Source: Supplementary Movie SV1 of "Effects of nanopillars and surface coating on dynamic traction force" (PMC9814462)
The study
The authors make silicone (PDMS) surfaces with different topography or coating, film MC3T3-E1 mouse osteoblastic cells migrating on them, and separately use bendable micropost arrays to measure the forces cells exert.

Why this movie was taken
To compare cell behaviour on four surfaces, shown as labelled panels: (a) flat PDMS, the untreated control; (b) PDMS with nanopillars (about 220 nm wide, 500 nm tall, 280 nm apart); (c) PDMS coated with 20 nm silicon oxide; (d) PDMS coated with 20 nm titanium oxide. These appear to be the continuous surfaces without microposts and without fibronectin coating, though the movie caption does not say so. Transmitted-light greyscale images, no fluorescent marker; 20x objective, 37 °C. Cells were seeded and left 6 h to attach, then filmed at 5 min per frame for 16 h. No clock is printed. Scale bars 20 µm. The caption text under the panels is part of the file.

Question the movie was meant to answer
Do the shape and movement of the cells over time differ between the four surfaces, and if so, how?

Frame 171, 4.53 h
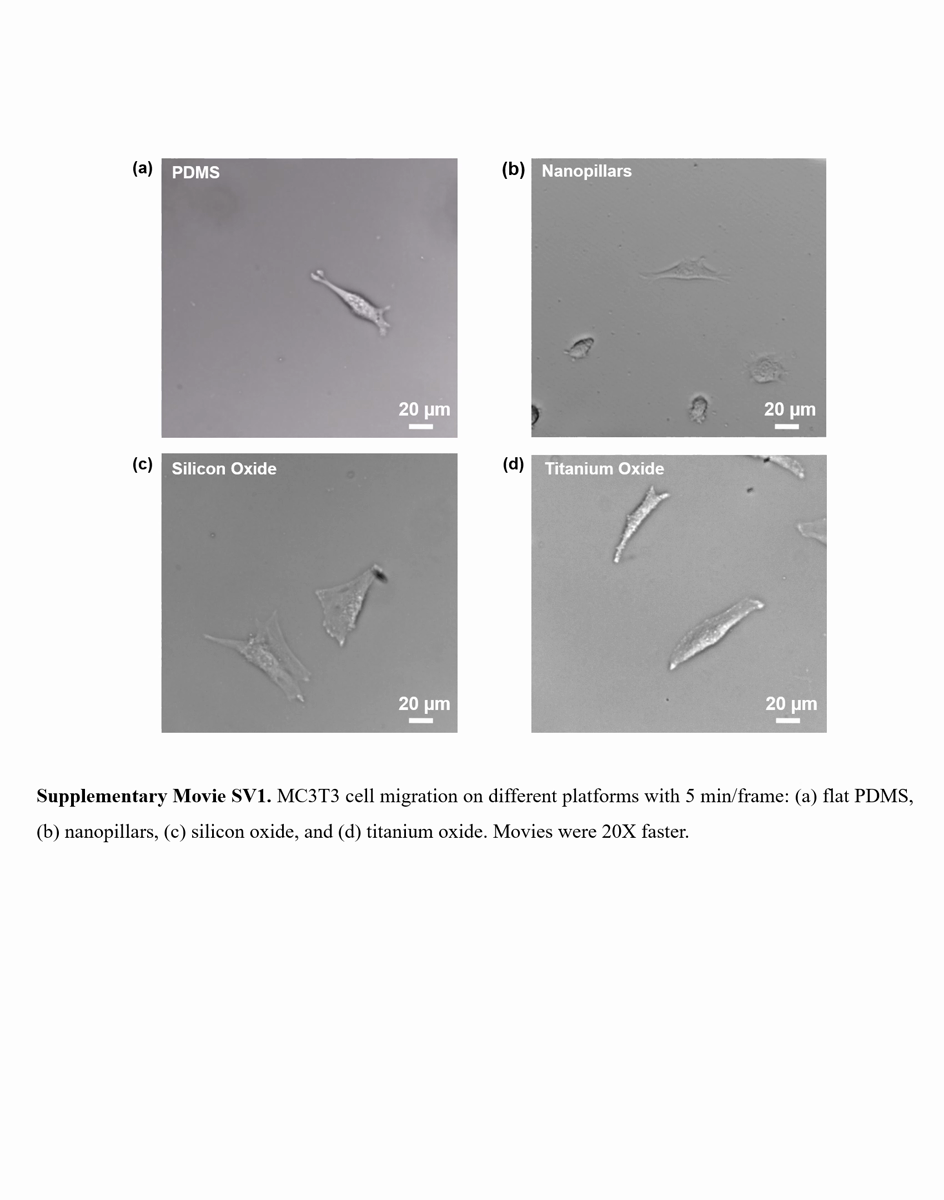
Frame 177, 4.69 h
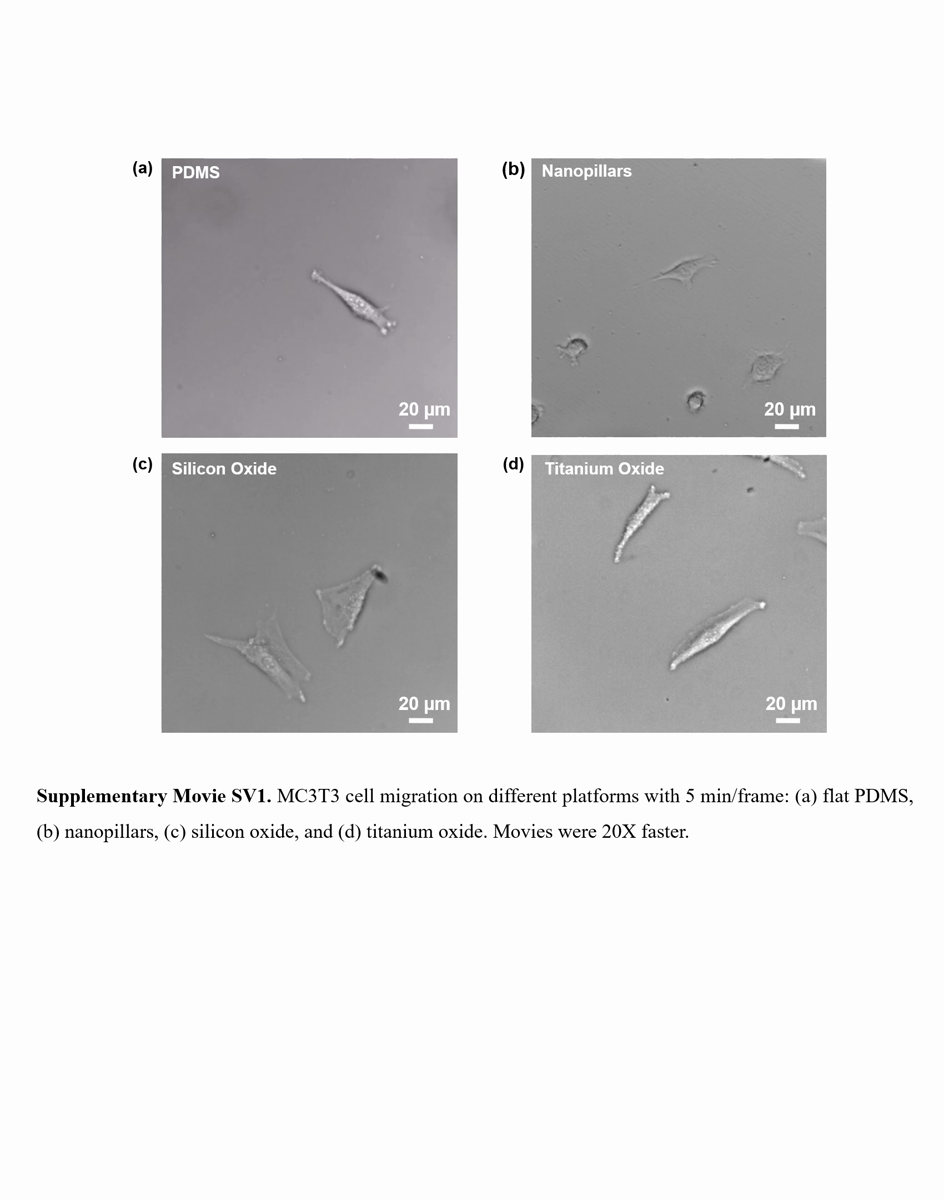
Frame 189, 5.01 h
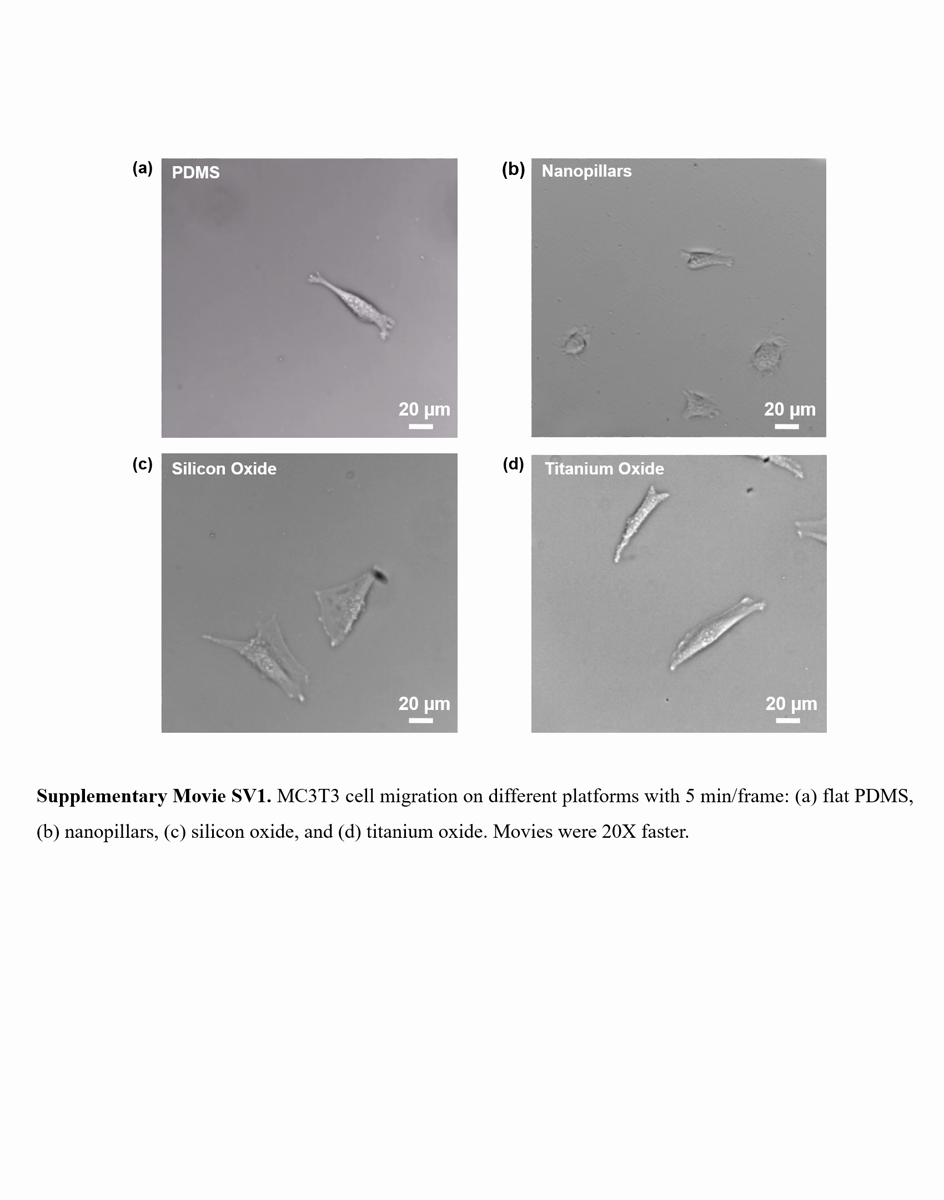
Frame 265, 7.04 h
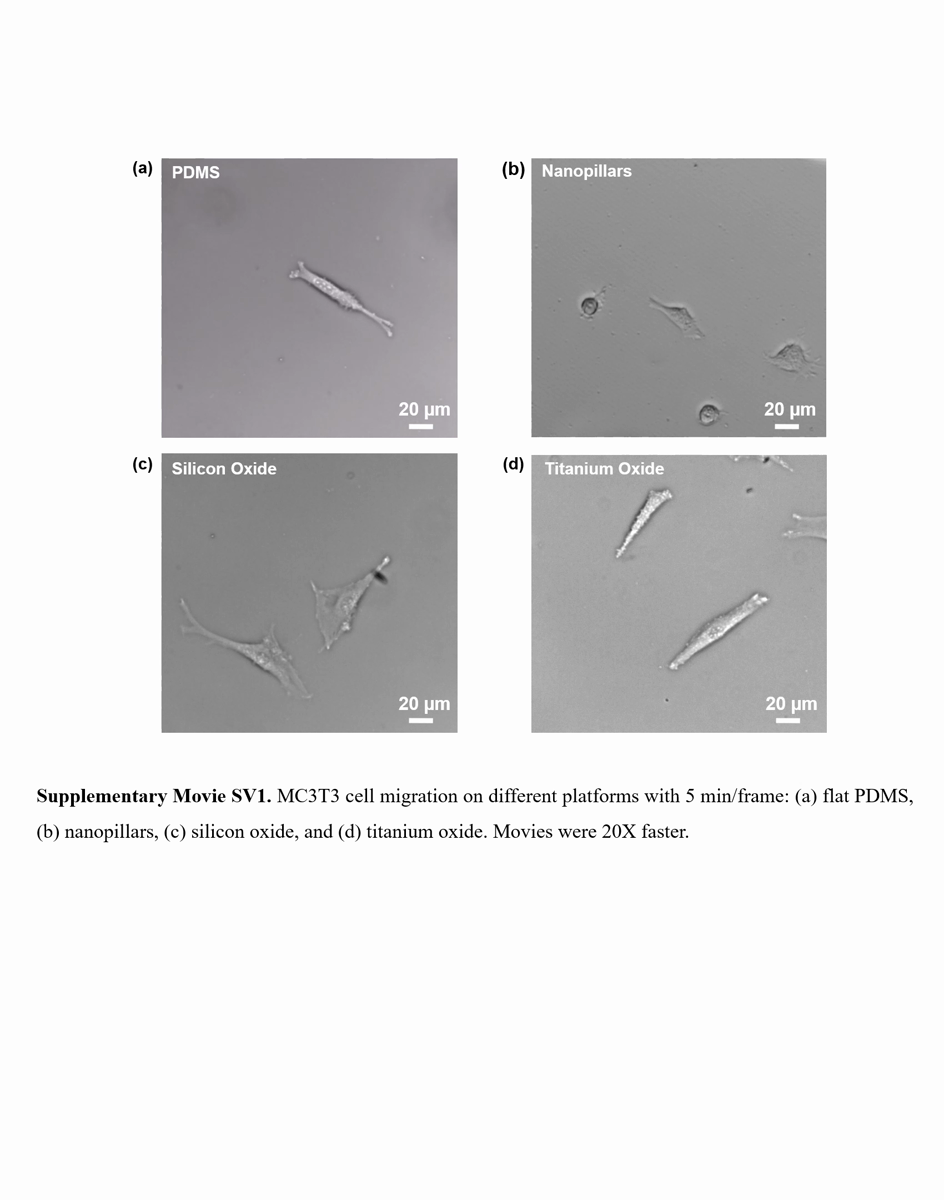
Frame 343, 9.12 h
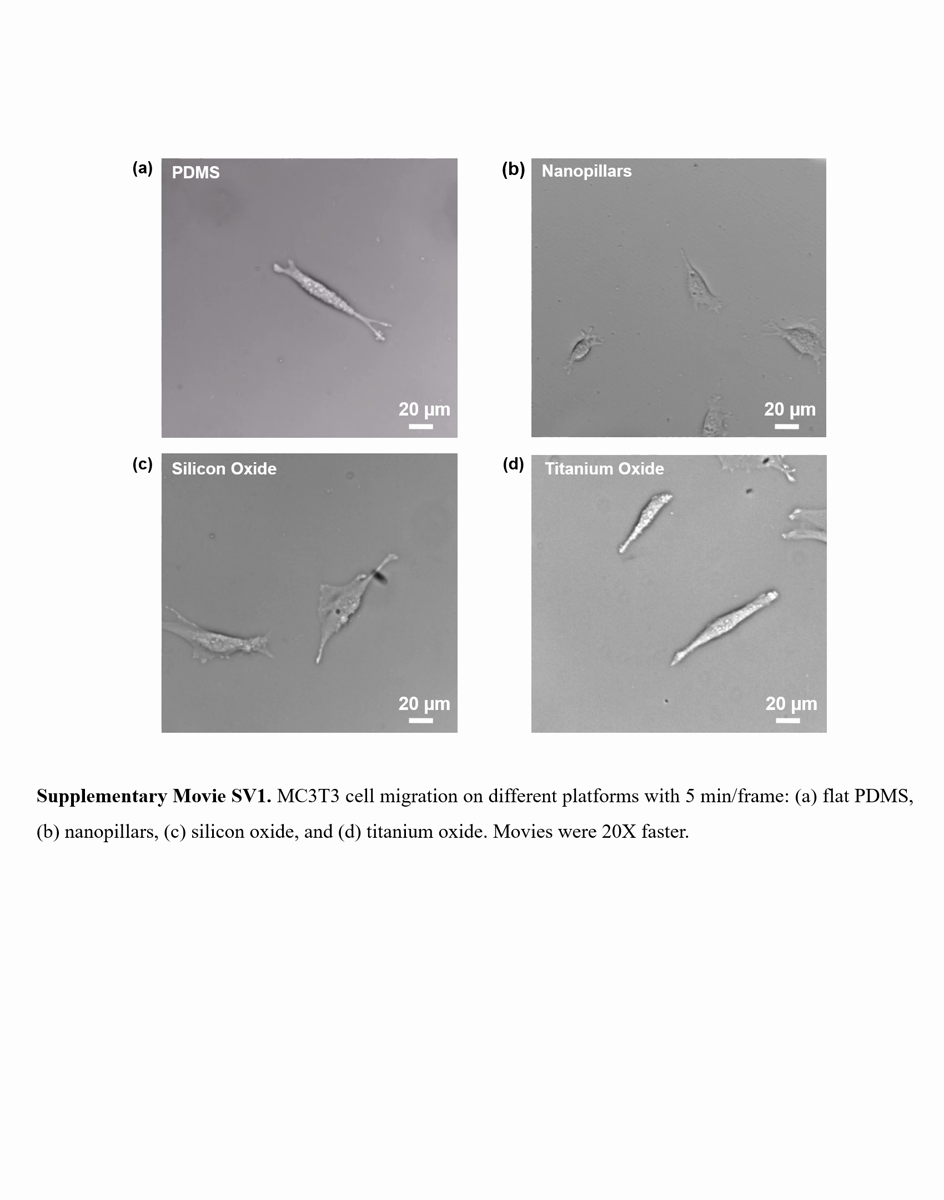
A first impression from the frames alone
Spread-collapse-respread cycles on nanopillars may be quasi-periodic, at about one cycle per 1-1.5 h. Seen: the lowest cell is compact near 4.69, 5.92, 7.04 and 8.67 h and thinly spread in between. The central cell is compact near 5.44, 6.03, 6.69, 7.31, 8.1, 9.87, 11.41, 12.32, 13.12, 14.16 and 15.04 h. Collapse takes one or two 5 min images, while spreading takes longer. Cycles continue for hours without the cell dying or settling. Inference: a relaxation oscillator would fit, in which spreading builds contractile tension until small adhesions fail together and the rounded cell starts again. Random independent detachments could also give this series, and the intervals are uneven.

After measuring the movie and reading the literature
Bone cells repeatedly stretch, snap back, stretch again
Two of four mouse bone-forming cells filmed on tiny silicone pillars repeatedly stretched out, snapped short within about ten minutes and stretched again, roughly once an hour, which matches the stretch-and-release migration cycle the paper already describes.

A crawling cell stretches, lets go at one end and recoils. Do the nanopillar cells here do more than that, with a rhythm of their own? What drives the collapses cannot be tested in this movie: tension, adhesion and force are not imaged.

The collapses are real in 2 of 4 nanopillar cells. I first restored the image order: seven isolated images are misplaced, while the run from 2.7 to 12.5 h is intact; the other panels show no swaps. The central cell shortens by at least 35% within one or two 5-min images 11 times between 5.4 and 15.1 h, after slower lengthening. The lowest cell becomes compact from 4.43, 5.76, 6.93 and 8.37 h and stays round up to about 25 min, timed by eye because the panel edge cuts it. The left cell has three such drops, two touching the edge, and the right cell none. Before 5 h the central cell has only one.

One flat cell and two titanium oxide cells show none by the same rule; two noisy silicon oxide outlines show one each. That is too few for a surface comparison.

Is it periodic? From 5.44 to 13.12 h the collapses come every 51 min with a coefficient of variation of 0.19. But the window was chosen after looking, looser rules give 0.36-0.43, and over the whole movie memoryless release is not rejected. A 25-min recovery time plus random release reproduces most versions, and no spectral peak rises above matched noise. 'About once an hour in one cell for eight hours' is seen; 'oscillator' is not.

In 7 of 11 collapses the cell centre jumps 15-31 um along the old axis, as when one end lets go. In 4 of 11 it moves only 9-11 um, once sideways. The axis turns by 45 degrees or more in 4 of 11, so a new axis is not the rule.

The paper has the core of this. It points to this panel for more frequent cytoskeletal rearrangements than on flat PDMS, shows contracted and elongated cells on nanopillar posts, plots two releases per surface and gives a 42 min cycle on nanopillars. The remaining figures and supplements opened show no single-cell shape cycles. The same laboratory described the cycle earlier in PMC9061871, and quasi-periodic movement with near-round pauses is known on microlanes.

Left as new are interval statistics for one cell on continuous nanopillars and rounding lasting up to about 25 min. The deciding measurement is intervals and centre shifts in many cells on flat and nanopillar PDMS, with and without fibronectin, from correctly ordered images.

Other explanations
1. Random detachment plus a recovery time. Not excluded; 0.45 as the timing model. With a 25 min dead time, P is 0.21-0.89 after 4.9 h; it falls to 0.008 only for the cleanest rule and window. With a 15 min dead time the cleanest rule gives 0.03 (after 4.9 h) and 0.00025 (4.9-13.3 h). No spectral peak exceeds a matched AR(1) noise model (P 0.36-0.70). This concerns timing only and fits the mechanical account.

2. Internal clock or excitable Rho pulses. 0.1. Excitable Rho during retraction is known elsewhere (PMC11378911, abstract only). Nothing here tests it, and no spectral peak supports a clock.

3. Splice artefact. Rejected for the main series: misplaced images are isolated, identified and absent from 2.7-12.5 h.

4. Division or death. Rejected for the central cell: it re-spreads after all 11 collapses with no visible daughter.

5. Collision with neighbours. 0.05 as main cause. The central and left cells are close near 6.4 and 11.1 h; at other collapses none is seen touching.

6. Weak adhesion on uncoated hydrophobic PDMS in general, not nanopillars. Not excluded: the comparison rests on one flat cell that began round and spread late.

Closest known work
PMC9814462 (source, opened; nearest). Same: cell line, nanopillars, slow elongation then release, about 42 min cycle. Differs: fibronectin-coated microposts, two releases per plotted trace, no regularity test.

PMC9061871 (opened at passages; nearest outside the source). Same: MC3T3-E1 elongated to 144 min, released 144-165 min, cycle repeats, with force. Differs: double-sided microposts, longer cycle.

PMC7153896 (opened at passages). Same: quasi-periodic migration with near-round pauses and delayed repolarisation. Differs: MDA-MB-231 on microlanes, where lane ends trigger the pause.

PMC6379512 (opened at passages): mentions extension and retraction only as background.

Abstract only: PMC10881163 (fibroblasts, irregular abrupt tail retractions); PMC3086868 (keratocytes at low adhesion, small and round); PMC11378911 (excitable Rho in retractions).

Left as new: interval statistics for one central cell on continuous nanopillars, and rounding lasting up to about 25 min.

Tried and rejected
Frame order at face value: rejected, seven images misplaced. First trackers lost the central cell at contacts; replaced by reseeded tracking with outlines checked by eye. A length outlier at frame 495 caused by debris was dropped. Area rules split single collapses (6.56 and 6.77 h), so several rules were compared. Spectrum: peaks at 48-97 min depending on window, none above AR(1) noise. My earlier statement that the cell often re-spreads on another axis is withdrawn after counting (4 of 11). My earlier omission of the left and right nanopillar cells is corrected. Bottom cell area could not be measured. One script failed partway and was rerun.

